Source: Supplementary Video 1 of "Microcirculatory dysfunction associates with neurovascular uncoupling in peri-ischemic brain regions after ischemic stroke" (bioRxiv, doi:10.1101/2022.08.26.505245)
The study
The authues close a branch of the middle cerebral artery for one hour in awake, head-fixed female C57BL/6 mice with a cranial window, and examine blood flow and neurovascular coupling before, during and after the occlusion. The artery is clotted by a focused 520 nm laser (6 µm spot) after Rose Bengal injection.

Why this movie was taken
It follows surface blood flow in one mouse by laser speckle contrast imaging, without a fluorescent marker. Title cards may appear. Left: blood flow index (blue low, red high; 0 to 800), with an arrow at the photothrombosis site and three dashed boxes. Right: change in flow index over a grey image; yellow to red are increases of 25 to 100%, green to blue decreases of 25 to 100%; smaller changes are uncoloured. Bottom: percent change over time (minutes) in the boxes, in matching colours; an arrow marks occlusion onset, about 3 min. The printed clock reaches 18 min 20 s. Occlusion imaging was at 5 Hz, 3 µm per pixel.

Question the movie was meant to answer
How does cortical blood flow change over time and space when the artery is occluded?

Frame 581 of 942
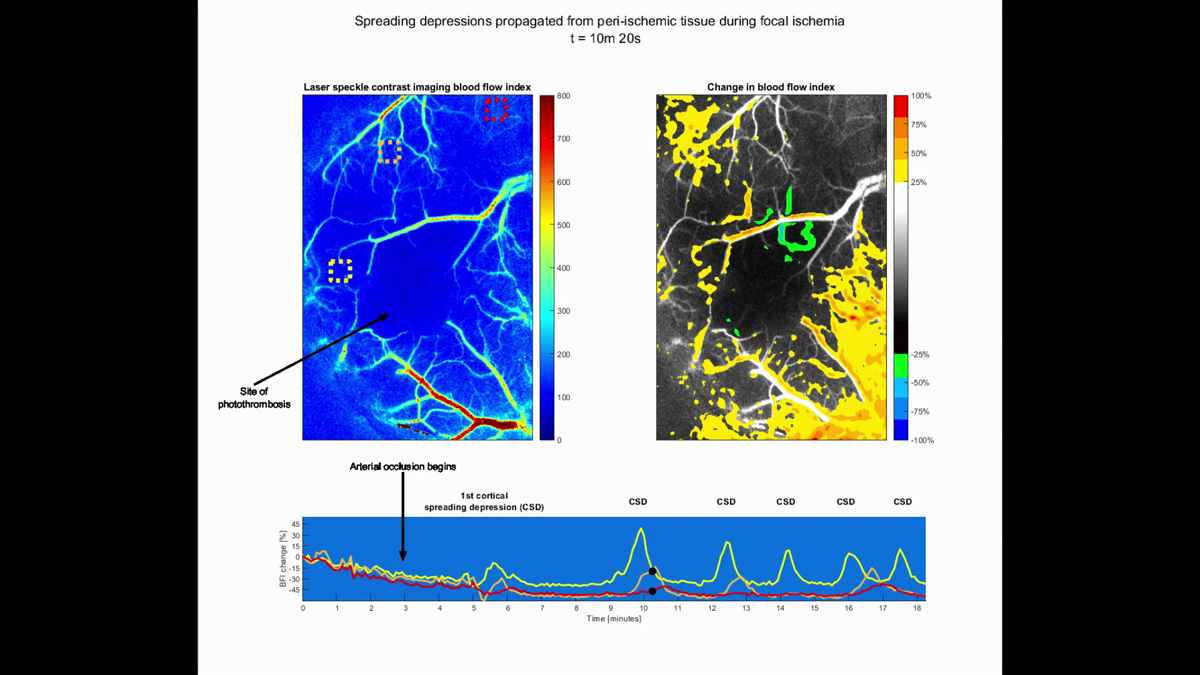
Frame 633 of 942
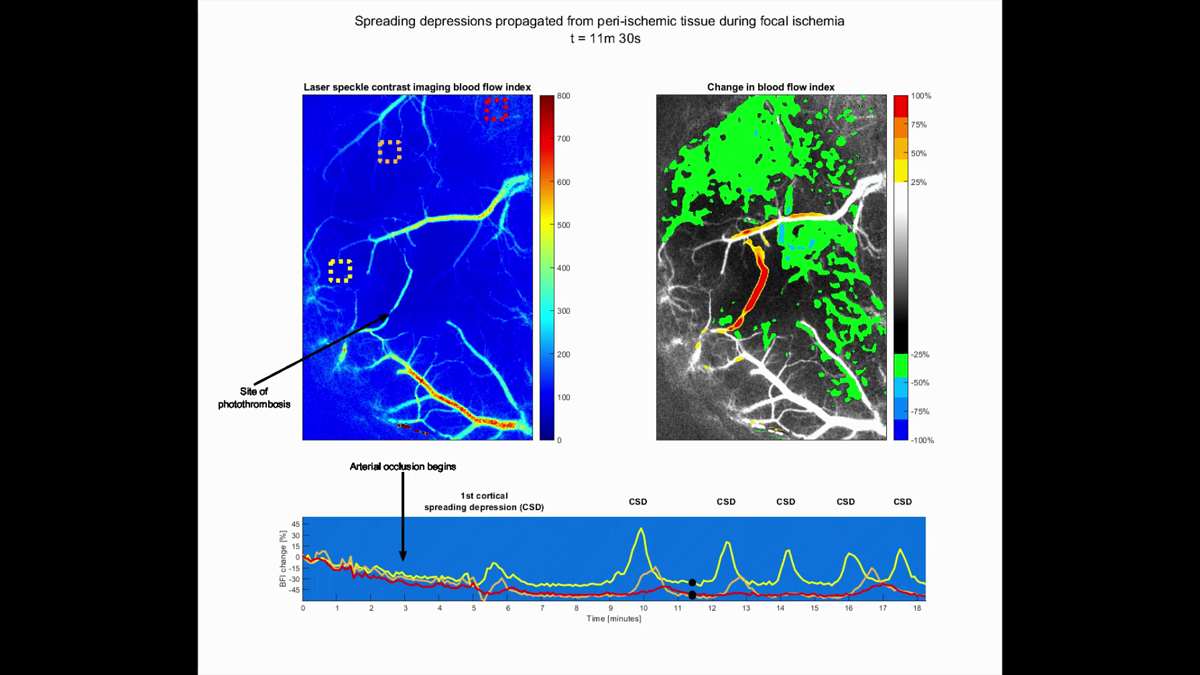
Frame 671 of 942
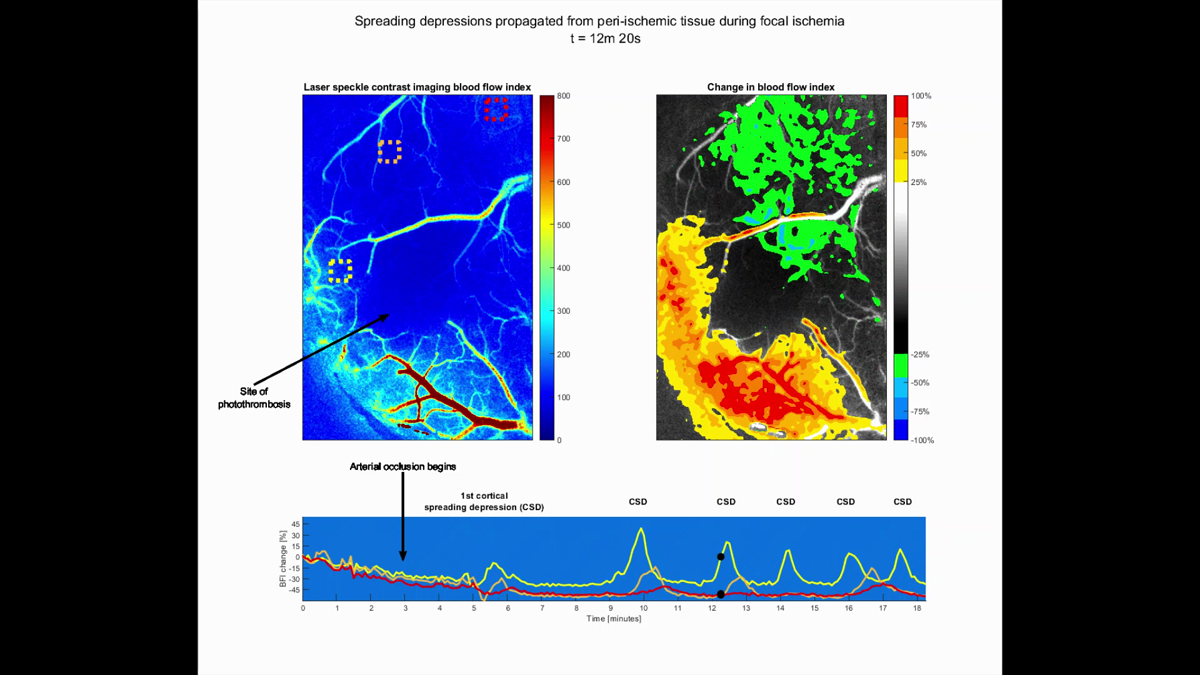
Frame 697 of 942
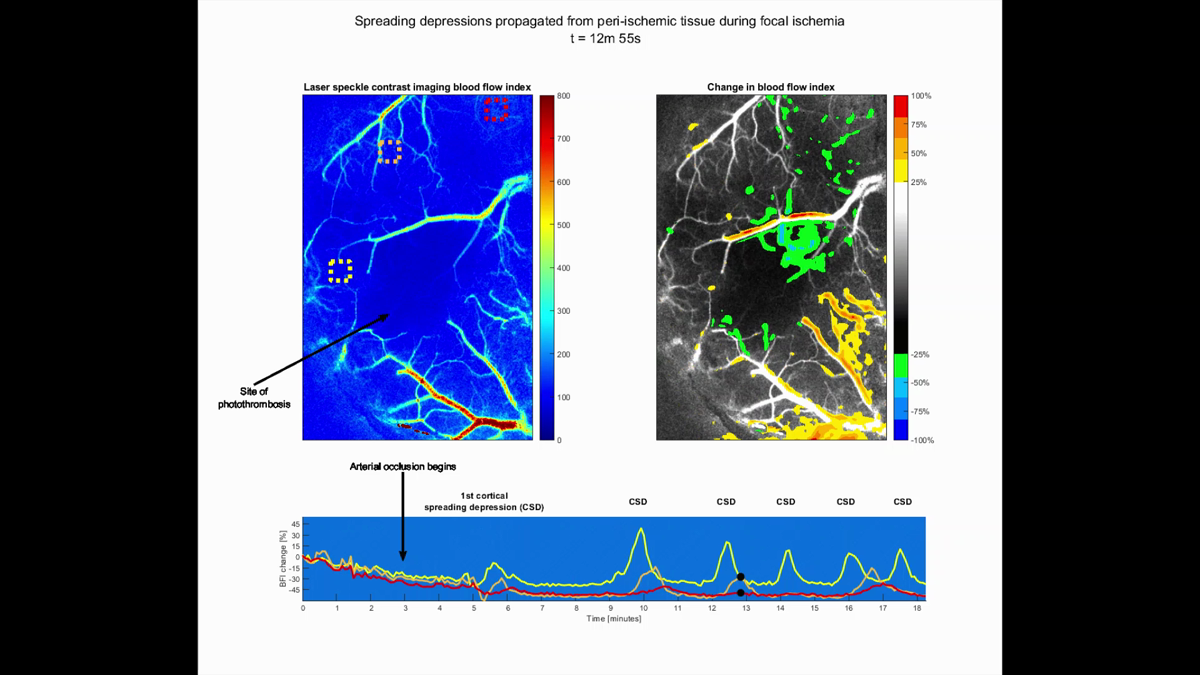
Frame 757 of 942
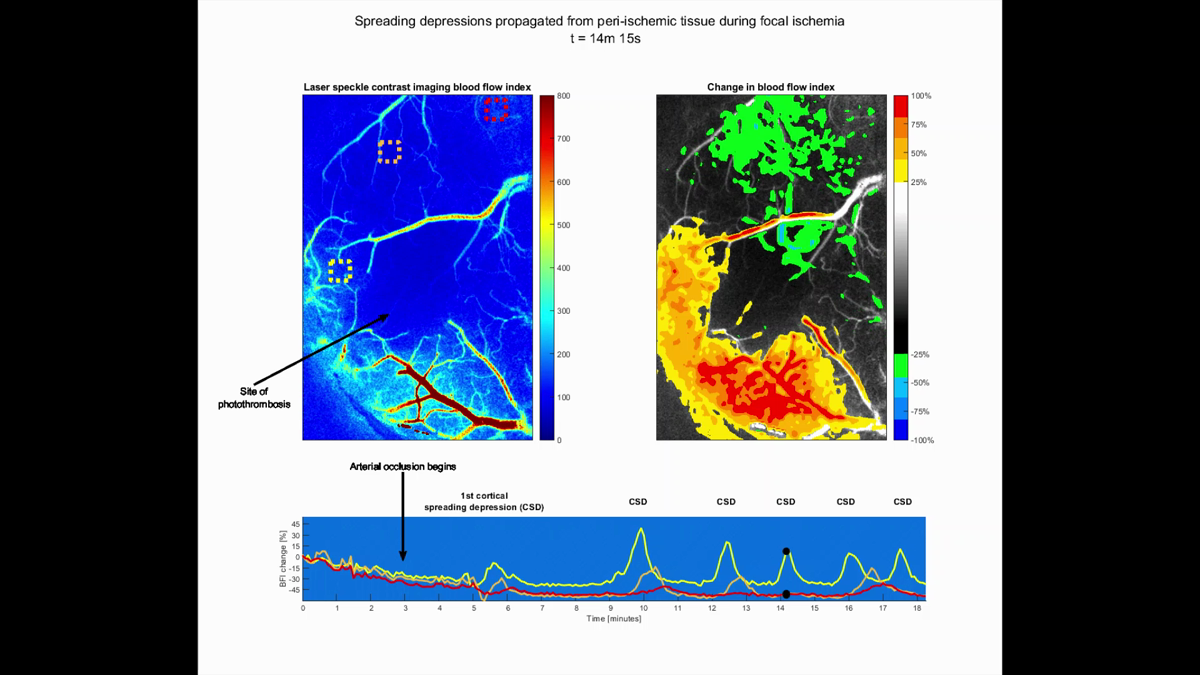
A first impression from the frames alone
Trunk-side tissue follows only some waves, resembling conduction block as the waves quicken. Seen: the nearest box peaks at about 9:55, 12:30, 14:10, 16:00 and 17:30, so intervals fall from over 2.5 min to about 1.5 min. The middle box responds to the second, third and fifth waves (about 10:20, 12:55 and 16:35) but stays near -50% through the fourth and sixth. The skipped waves would have arrived within about 1.5 to 1.75 min of its own last response; the followed ones came after about 2.5 min or more. Inference: a local recovery time of roughly 2 min would let slow waves through and block fast ones. Either the cells are refractory, or the cells depolarize but their vessels cannot dilate. Few waves, one animal.

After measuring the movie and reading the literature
A blocked stroke wave returns from behind
In one mouse with a blocked brain artery, some spreading flow waves die out on one side of the damaged area, and one of them travelled round the other side and entered the skipped tissue from the opposite direction about a minute later.

Spreading depolarizations are slow waves of cell depolarization that start around a stroke. This movie shows only the flow changes that accompany them, in one mouse, so no test of the cells themselves was possible.

The observation holds. The middle box follows waves 2, 3 and 5 (rises of 38.8, 24.5 and 30.5 points) and hardly wave 4 or 6 (4.0 and 1.1), while the yellow box responds to all. The wave-6 test is short because the record ends about 25-35 s after the expected rise. In the surrounding upper arm, wave 4 was followed at 10 of 39 sites and wave 5 at 39 of 39.

The interpretation holds only in part. In the upper arm, time since the last response separates followed from skipped waves (AUC 0.79) and wave strength at the source does not (0.46). Across the whole field interval is a weak predictor (0.62), and in the right arm it is none (0.46), where wave strength does better (0.77). Tissue can fail simply because the wave died upstream, but I did not test that separately. A fixed 2 min recovery is wrong: 143 of 209 pairs at 80-120 s were followed. I hold refractoriness as main cause at about 60%.

The clearest finding is in the other arm. Wave 5, the weakest at its start, died at the lower right edge and was followed at 2 of 18 right-arm sites on schedule. It passed the upper arm slowly (28 s against 14-15 s), rounded the top and descended the right side, in downward order in 8 of 8 columns, until it met wave 6 (frames). The right tissue could therefore respond. A hidden depolarization there would have annihilated the returning front, so I infer that the wave itself had been blocked (about 80%). This is one event. Vessel-only failure stays possible for waves 4 and 6 in the upper arm.

The paper plots the middle-box trace in the movie and lists wave number and speed, but I found no mention of skipping or reversal. Fig. 2B draws outward arrows only; Fig. 2D shows 5 of 5 waves followed at long intervals. Figs 3 and 4 contain no waves, nor does the other movie.

The kind is known. Li 2014 models skipped areas, slow later entry and re-invasion from behind, and papers opened here state that peri-infarct waves circle the core. What is left is one imaged example. Pacing waves at set intervals with potassium or glutamate imaging would decide the cause.

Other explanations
1. Weak source or shifted start: wave 5 was weak and began small at the lateral edge, and in the right arm strength predicts following better (AUC 0.77) than interval (0.46). About 25% as the main reason for the right-arm failure. Against it in the upper arm: AUC 0.46.
2. Vessel-only failure (cells depolarize, vessels do not dilate): about 15%. Argued against for wave 5 on the right by the returning front (1 event); not excluded for waves 4 and 6 in the upper arm.
3. Distance-dependent fading: real (AUC 0.77 for lag; wave 3 failed at 8 of 23 in-between sites despite about 155 s). It contributes, but cannot explain why wave 5 filled the upper arm after wave 4 did not.
4. Steady loss of response: not supported, upper arm 10 of 39 then 39 of 39.
5. Motion or display artefact: under 2%; no shift, and absolute index shows the same.
6. Whole-brain flow swings: not supported; fronts travel and the arms disagree at the same moment.

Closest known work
Nearest, opened: PMC3882242 (Li 2014). A computational model made to explain published repetitive waves that cross some areas and bypass them next time. Same: slow recovery blocks one wave, admits the next slowly, and open wave ends turn and enter the formerly blocked area. Differs: simulation with imposed recovery rate, not spontaneous ischemic waves in an awake mouse. It cites an interval-dependent experiment (Chen 2007), not opened.
PMC7393358 (opened in passages): induced waves imaged by flow in anesthetized mice; states that peri-infarct waves circle the core in rodents and lists refractory period as a factor, yet found no correlation of angular variance with interval, and warns that flow may not match depolarization.
PMC5602748 (opened in passages): reviews cycling around lesions and ischemic zones.
PMC3049513 (Kumagai 2011): not in the open collection. Nakamura 2010: not found.
Left as new: one imaged in vivo example of failure in one arm followed by entry from behind.

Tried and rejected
Local interval as a general rule: weak across the field (AUC 0.62) and absent in the right arm (0.46). One universal 2 min recovery time: rejected (143 of 209 pairs at 80-120 s followed; the far corner barely follows wave 3 at about 150 s). Frame shift: 0 px; local red/cyan fringes along lower vessels from about frame 797 do not involve the tissue sites. Late right-side response as ordinary wave 6: rejected above about row 190, order is top to bottom in 8 of 8 columns. The right-hand colour map alone: thresholded at 25%, hides weak responses. Per-wave areas in a check not used (overlapping windows for waves 5 and 6), nor the "0.17" for wave 6 in a check (falling tail of wave 5). First registration script failed.

